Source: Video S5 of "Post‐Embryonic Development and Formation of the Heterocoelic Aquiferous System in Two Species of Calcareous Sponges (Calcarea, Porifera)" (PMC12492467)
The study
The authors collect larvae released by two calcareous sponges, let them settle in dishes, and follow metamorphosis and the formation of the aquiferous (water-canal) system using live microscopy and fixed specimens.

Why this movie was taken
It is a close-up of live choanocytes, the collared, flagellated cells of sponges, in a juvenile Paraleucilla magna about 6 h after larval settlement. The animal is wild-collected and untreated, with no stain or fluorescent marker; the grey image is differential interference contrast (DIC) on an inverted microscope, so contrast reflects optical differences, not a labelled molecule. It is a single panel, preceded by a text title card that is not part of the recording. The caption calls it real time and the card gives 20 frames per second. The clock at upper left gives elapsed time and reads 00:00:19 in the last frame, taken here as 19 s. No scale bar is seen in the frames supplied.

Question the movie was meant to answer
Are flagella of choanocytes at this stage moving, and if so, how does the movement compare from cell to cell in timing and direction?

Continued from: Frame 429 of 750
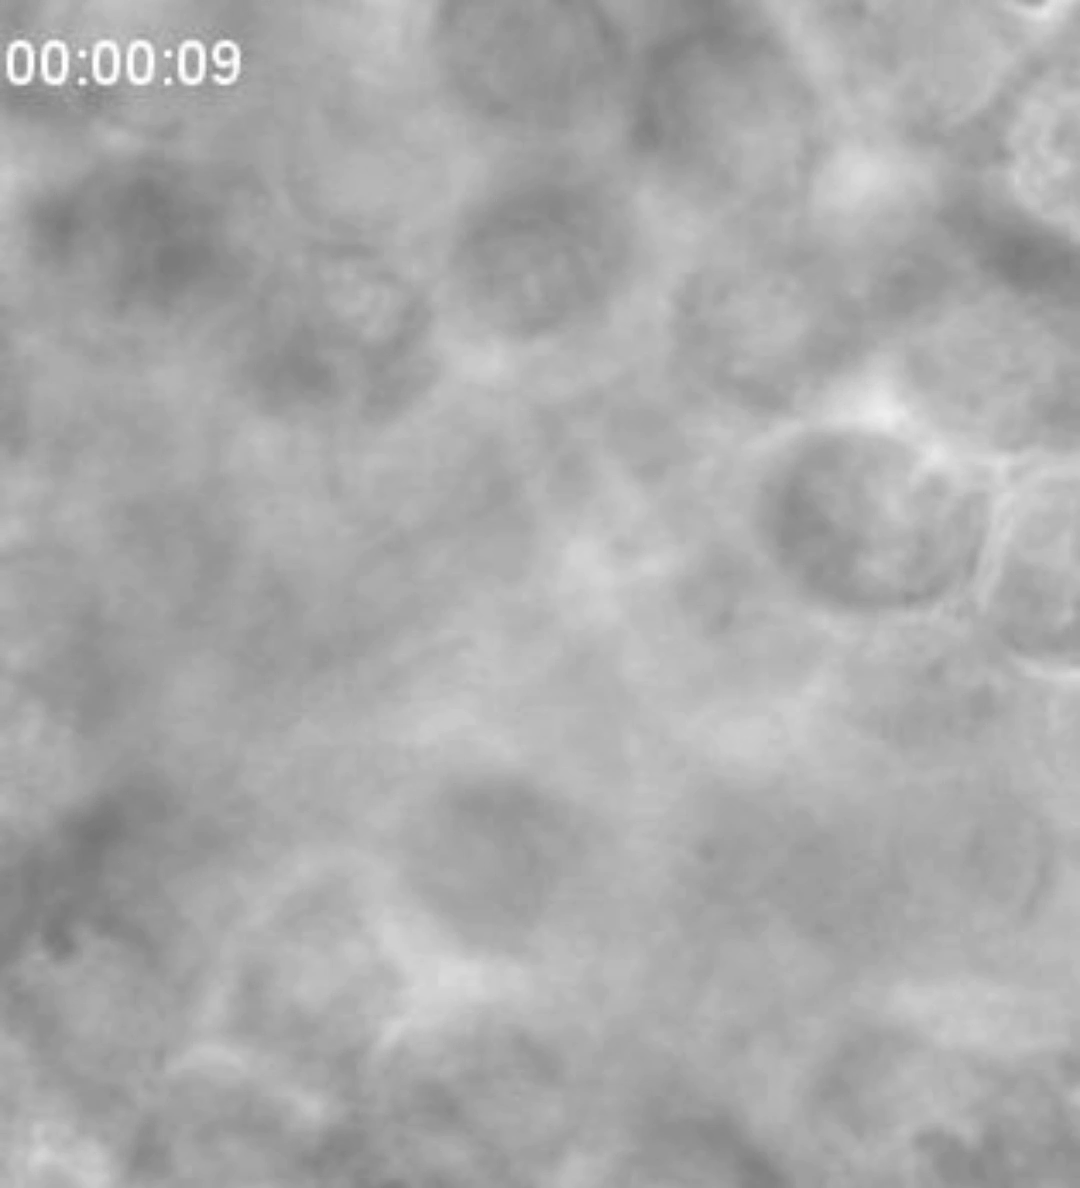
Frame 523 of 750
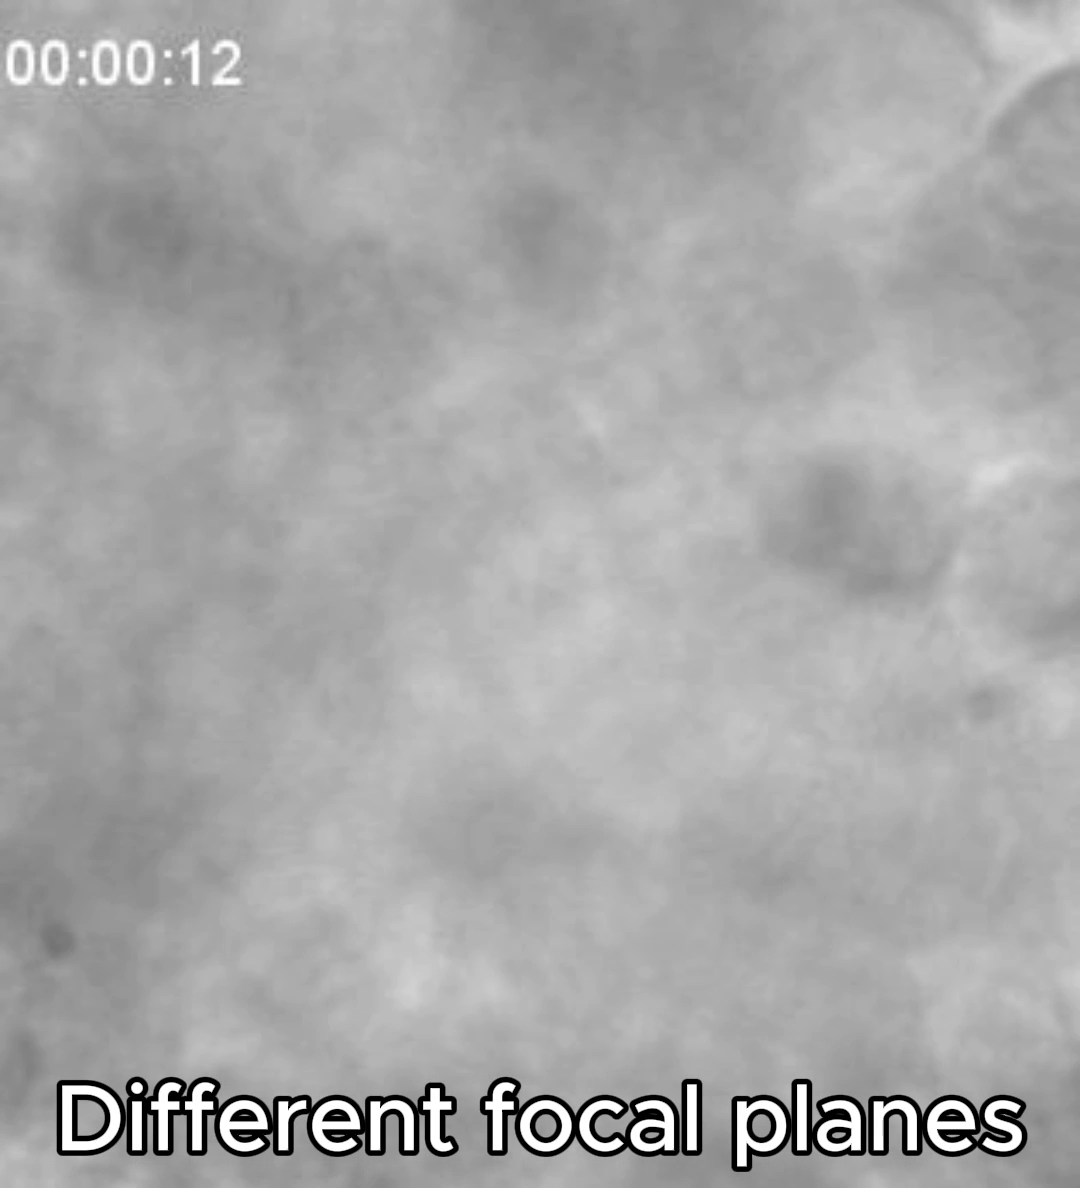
The flagella beat on while the authors focus farther from the cell bodies, as the new "Different focal planes" caption says. Over about 3 s the flicker at the four-sided cell weakens, whereas the bands of its upper neighbour and of the cell to the lower right stay strong to near the end. Different cells' flagella therefore probably reach, or lean into, this depth differently. Tempo and orientation still differ between neighbours.

The moving shafts cross the broad, finely mottled area where few cell boundaries are visible. That makes the area more likely a fluid-filled space beyond the cells' flagellated ends, perhaps an early chamber or central cavity, than solid tissue. Its walls and any opening cannot be seen, so a working chamber is not shown. The short, faint line late in the interval fits a piece of one of these flagella.

The right-hand granular cell loses its rim and internal texture but stays beside its neighbour, as expected when focus passes beyond a rounded cell. The pale strip between them fades without swinging, which supports a border or gap. A larger rounded margin becomes clearer toward the upper right, so cells lie at different depths.

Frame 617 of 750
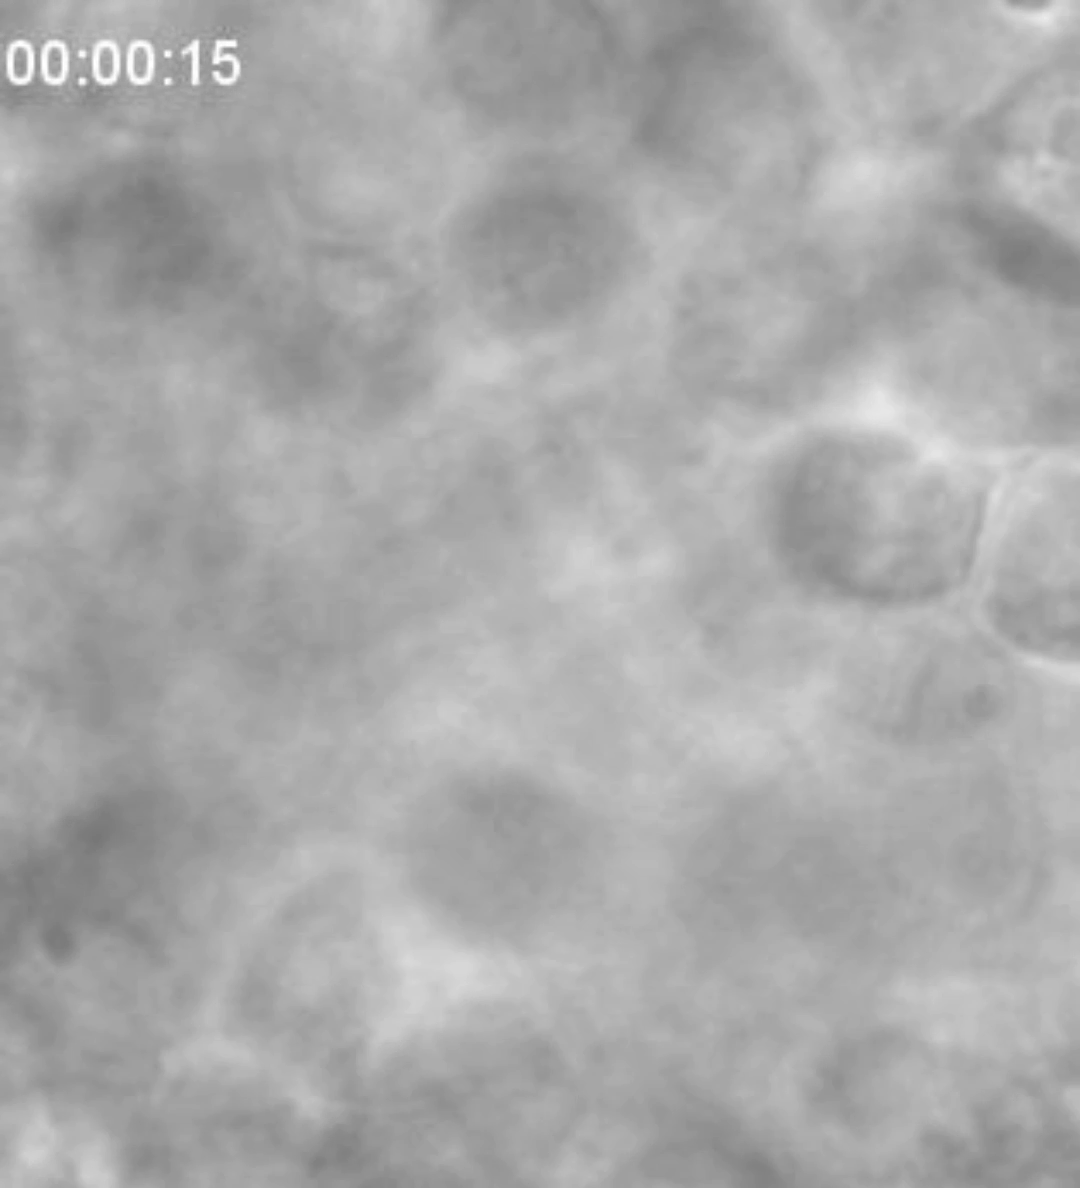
The flagella have not stopped. As focus drifts farther from the cells for about the first second, their flicker almost disappears; when focus returns over the next 2 s, the bands come back along the same lines. The band to the lower right resumes at its earlier apparent tempo, near two repeats a second, and that at the four-sided cell again runs near one and a half. The fading was therefore optical, and each cell seems to keep its own rhythm rather than settling into a shared one.

The cells have also kept their arrangement. The right-hand granular cell regains its rim, its granules and the pale strip against its neighbour in the same place, which supports a stable border or narrow gap. Rounded, fairly smooth cells emerge around the mottled area, separated by pale spaces. With flagella sweeping across its centre, that area is probably space in front of the choanocytes, though its limits stay indistinct.

The dark dot beneath the granular cells keeps its place even at deepest blur, so it is probably dirt in the optics. A faint, thin line beside the lower cells could be a flagellum or a cell edge.

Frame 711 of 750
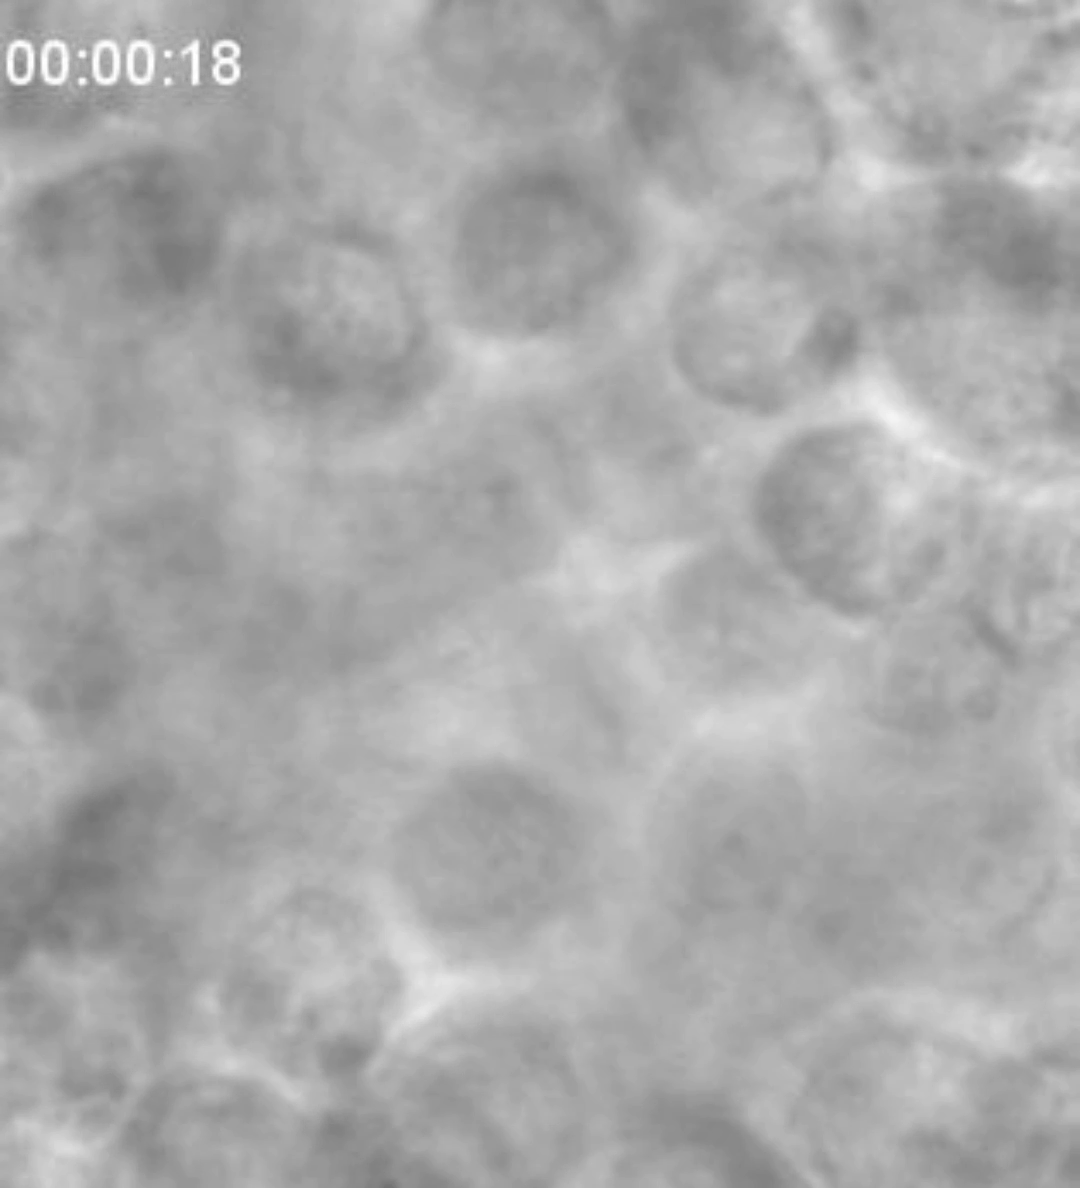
The central choanocytes beat independently throughout this interval of about 3 s, and the view is steady enough to compare them. The four-sided cell's band repeats about one and a half times a second, the lower-right cell's about two, the upper neighbour's three to four, the one left of the cleft just over four, and the one below the cleft about seven or more. Compared with 6-9 s the lower-right cell looks slightly faster and the left one slightly slower, so their drifts are not shared. Band orientations also still differ. True rates may be higher than they appear at this frame rate.

Rounded cells with pale, star-shaped spaces where several meet sharpen without changing places, so focus moves on while the cells stay still. Faint outlines appear in the mottled area where the flagella sweep, which fits cell bodies lying at one depth and a space for their flagella beside them at the next.

Above the right-hand granular cell, another cell emerges as a ring with granular contents and a compact dark body at its edge. That body condenses from a diffuse shadow and stays put, so it is probably a dense inclusion or small neighbouring structure rather than a flagellum.

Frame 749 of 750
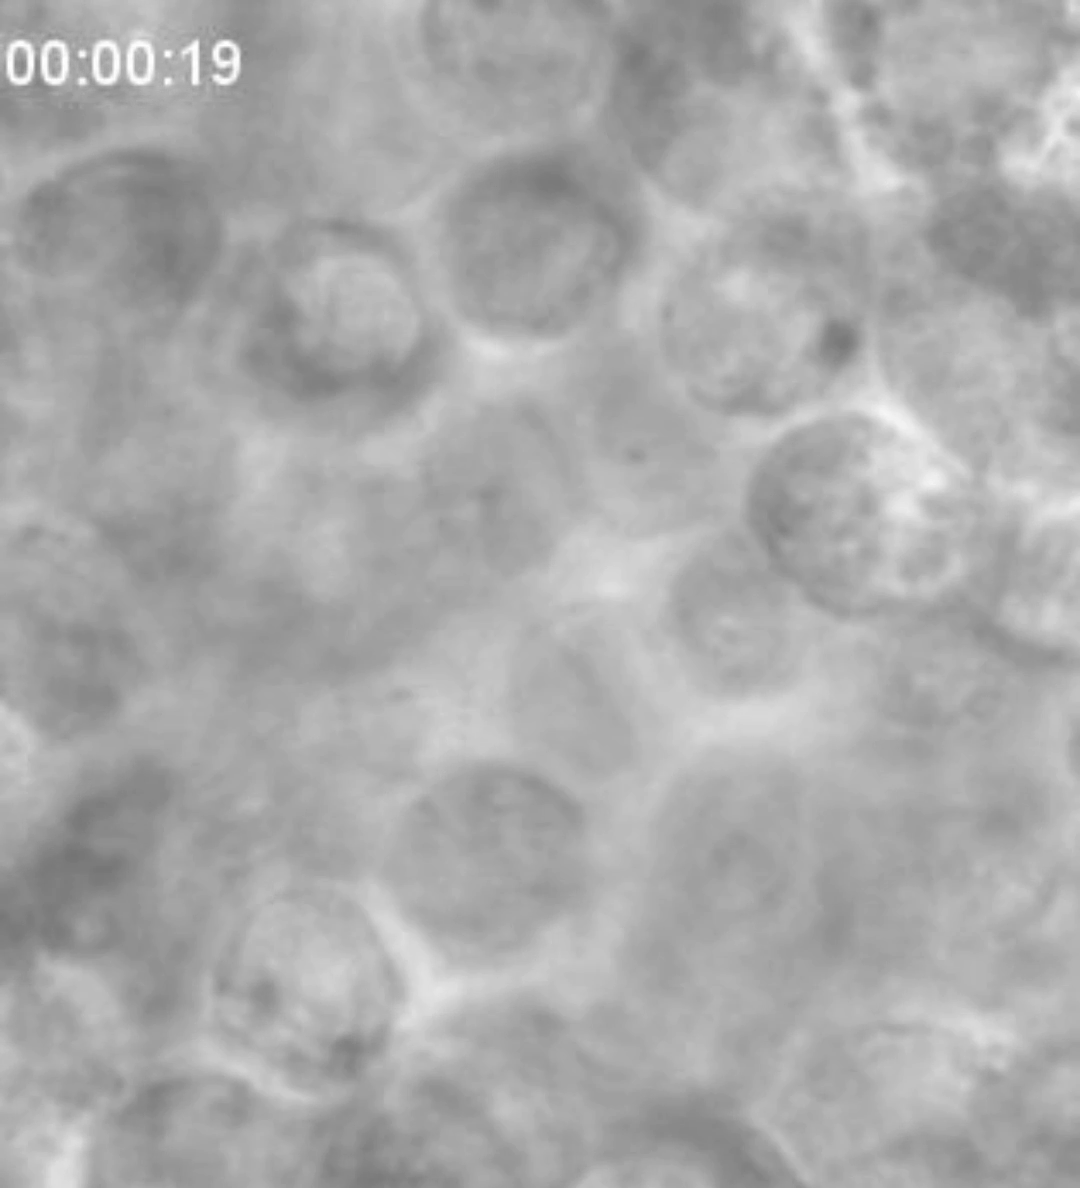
The recording ends with the flagella still beating, as focus settles back toward the cells for just over a second. In the four-sided cell a point turns bright and swings within the cell outline for several frames, as an end-on flagellum does, so this is beating rather than a nucleolus or image noise. Spots in its upper neighbour, in the cell to the lower right and left of the cleft also move, again at their own moments and along their own lines. The live frames therefore support the authors' statement that the beating is unsynchronised and in different directions.

Outlines sharpen gradually across the layer without the cells changing places, showing a continuous population of rounded cells with narrow spaces between them. Faint cell outlines emerge even in the middle of the mottled area, so the space there lies in front of a layer of cells at another depth, not in place of them. Without a view of its walls or of moving particles, this is not evidence that water is being pumped.

The upper-right cell gains a wider outline, and a thin pale border now runs outside its dark body, making that body more likely an inclusion in the cell than a neighbouring structure.

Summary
The juvenile is turning larval cells into a water pump while it builds a skeleton, and some of its future pump cells already beat their flagella. In mature calcareous sponges, each choanocyte beats a flagellum inside a microvillar collar, and chambers of these cells drive water through the canals. Here, rounded cells pack around refractile rods, probably young calcite spicules (0-1 s). Many cells hold round inclusions, perhaps larval reserves.

Focus appears to travel from the vesicle-filled basal parts of the cells, past probable nuclei (2-3 s), to small central spots that swing within each cell (3.5-5 s), and then along flagella beating beyond the cell bodies (5-12 s). The flicker nearly vanished when focus went farthest (about 13 s) and returned with it (14-20 s). The cells held their places throughout; changes in their outlines were optical, while the flicker was real movement. No collar, working pump or water flow was shown.

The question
Yes, the flagella are moving, and neighbours differ in timing and direction. More than a dozen short bands, each about a cell's width long, flicker repeatedly above the still cells, clearest at 6-9 s and 15-19 s. Their apparent rates run from about 1.5 to at least 7 repeats per second: slow at the four-sided cell and the one to the lower right, faster in the upper neighbour and left of the cleft, fastest below the cleft. The small changes in rate over time are not shared. Bands point in many directions; those at the four-sided cell and below the cleft are nearly at right angles. This supports the title card's statement.

At 20 frames per second fast beats are aliased, so true rates, and the way the bends travel, cannot be read; demosponge choanocytes beat at about 11-26 Hz [PMC11962469]. Aliasing cannot make equal steady rates look unequal, so the lack of synchrony is secure.

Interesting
Flagella beat at 6 h, in tissue where no complete canal is visible. In the authors' later movie, S6 (12-24 h), the choanoderm is labelled functional only about 7 h into the recording, so beating probably starts before pumping. I am confident of the beating, less so of the order. Tracer beads and high-speed imaging at 6-20 h would test it.

The flagella sweep a mottled region with few cell boundaries, probably a fluid-filled space in front of the choanocytes and perhaps an early chamber. Confidence is moderate, because its walls are never seen. A confocal stack with membrane and flagellar labels would show them. In freshwater sponges, modelling suggests that flagella beating against the flow help raise chamber pressure [PMC11962469], so mixed directions need not mean immaturity.

Neighbouring cells differ strongly in contents at any one plane (3 s), but the focal sweep suggests that inclusions lie toward one end of a cell, so part of the difference may be depth. Lipid and yolk staining with choanocyte markers would separate the two.

Tapering rods lie among the cells by 6 h (0-1 s), so skeleton building may overlap choanocyte differentiation. I am fairly sure they are spicules; polarised light would test for calcite.

